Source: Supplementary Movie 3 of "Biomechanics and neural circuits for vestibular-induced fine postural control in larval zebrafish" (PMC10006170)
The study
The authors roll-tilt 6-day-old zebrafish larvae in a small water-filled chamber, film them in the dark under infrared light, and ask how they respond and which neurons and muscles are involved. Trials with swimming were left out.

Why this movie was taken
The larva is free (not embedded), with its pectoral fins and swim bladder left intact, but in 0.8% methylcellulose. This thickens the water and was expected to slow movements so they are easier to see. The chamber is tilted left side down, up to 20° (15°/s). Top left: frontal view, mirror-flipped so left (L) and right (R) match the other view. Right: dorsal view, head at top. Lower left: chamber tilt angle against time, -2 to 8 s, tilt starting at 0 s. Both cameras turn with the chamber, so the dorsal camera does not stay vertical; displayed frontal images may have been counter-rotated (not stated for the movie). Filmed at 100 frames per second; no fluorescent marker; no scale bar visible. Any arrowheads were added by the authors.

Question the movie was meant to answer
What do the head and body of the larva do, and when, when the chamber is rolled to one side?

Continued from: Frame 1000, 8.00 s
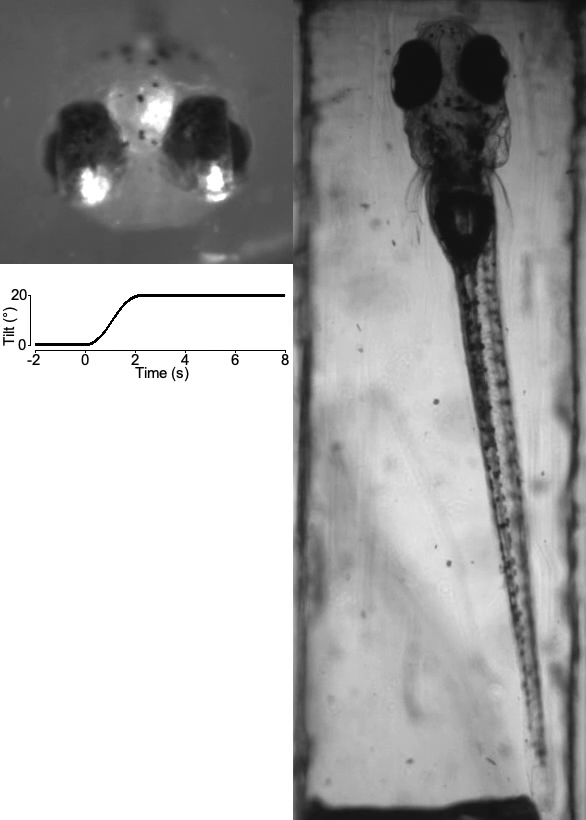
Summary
A larval zebrafish stays upright by sensing head roll, in other work mainly through its utricles, and sending vestibular signals through the brainstem to spinal motoneurons. Before the tilt, this larva lay level and nearly straight, made a spontaneous leftward saccade at about -1.66 s and beat both pectoral fins together, one stroke every 0.6-0.7 s. As the chamber rolled left side down, the larva was carried with it, probably by viscous drag, reaching about 20° of head roll by 2.02-2.2 s. Meanwhile it bent toward its right, ear-up side around the swim bladder: a creep to about 2° by 0.76 s, a jump to 6° by 0.88 s, then further steps to a peak of about 13° at 2.2 s. The steps came with bursts of fin strokes. Once the chamber stopped, the bend fell to about 7° by 3.0 s and then eased slowly, while the larva righted itself: about 13° of roll remained at 4.04 s, 9-10° at 5.30 s and 3° at 8.00 s. Ear-up trunk muscle contraction, displacing swim bladder buoyancy from body weight, would explain this, but neither muscle activity nor torque was measured.

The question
The movie answers this partly. It clearly shows that the head first rolls left with the chamber (0.2-2.2 s), then rights without a swim bout, from about 2.2 s to about 3° at 7.82-8.00 s. Eye heights and the pigment spots between the eyes agree on direction and course, but the last few degrees are uncertain because gaze shifts move the eye outlines and head turning moves the spots; the spots alone would leave up to about 7°. The body bends toward the ear-up side well before righting becomes visible: the sharp onset is at 0.76-0.88 s and the peak at 2.2 s, when the larva still rolled with the dorsal camera and perspective adds little. The bend's late easing is less certain, because the larva is by then rolled relative to that camera. The order, bend before righting, fits the bend causing recovery, but one trial cannot prove it. The study's other movies help: a larva without pectoral fins also levels its head, whereas one with a deflated swim bladder keeps its tilt. Whether righting was complete here is unknown.

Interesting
1. The bend loses nearly half its depth within 0.8 s of the chamber stopping, while head tilt falls by only about a fifth, and then outlasts the stimulus as a smaller curve. This suggests a brief component tied to roll speed on top of a sustained one tied to tilt. Vestibulospinal neurons in other work respond mostly to sustained tilt (PMC9908314), so the brief part may come from another pathway. Confidence is moderate. Tilting to the same angle at several speeds, with calcium imaging of trunk muscle, would test this.

2. Righting slows from about 4-6°/s just after the chamber stops to about 3°/s near 4-5 s and 2°/s at the end, roughly as the bend and the remaining tilt shrink. The trunk and tail seem to right together with the head: by 5.30 s and 8.00 s, dark pigment lies along the left flank and a paler band along the right, as expected when the body rolls relative to the camera. Confidence is moderate. Roll and bend could be tracked at several body levels with a camera fixed to gravity.

3. Fin beating changes with the tilt. From 0.76 to 2.2 s single strokes give way to four bursts of two to four strokes, roughly 15 per second and partly alternating left and right; afterwards the fins return to one or two strokes about every half second. The bursts coincide with steps in the bend but righting proceeds smoothly between strokes, so they may share a descending command with the bend without supplying the torque. Baseline beats may serve gas exchange, as proposed for larval fins (PMC4097112). Confidence is high for the bursts, low for their cause. Recording fin and trunk motor nerves together during tilt, and varying oxygen, would separate these roles.

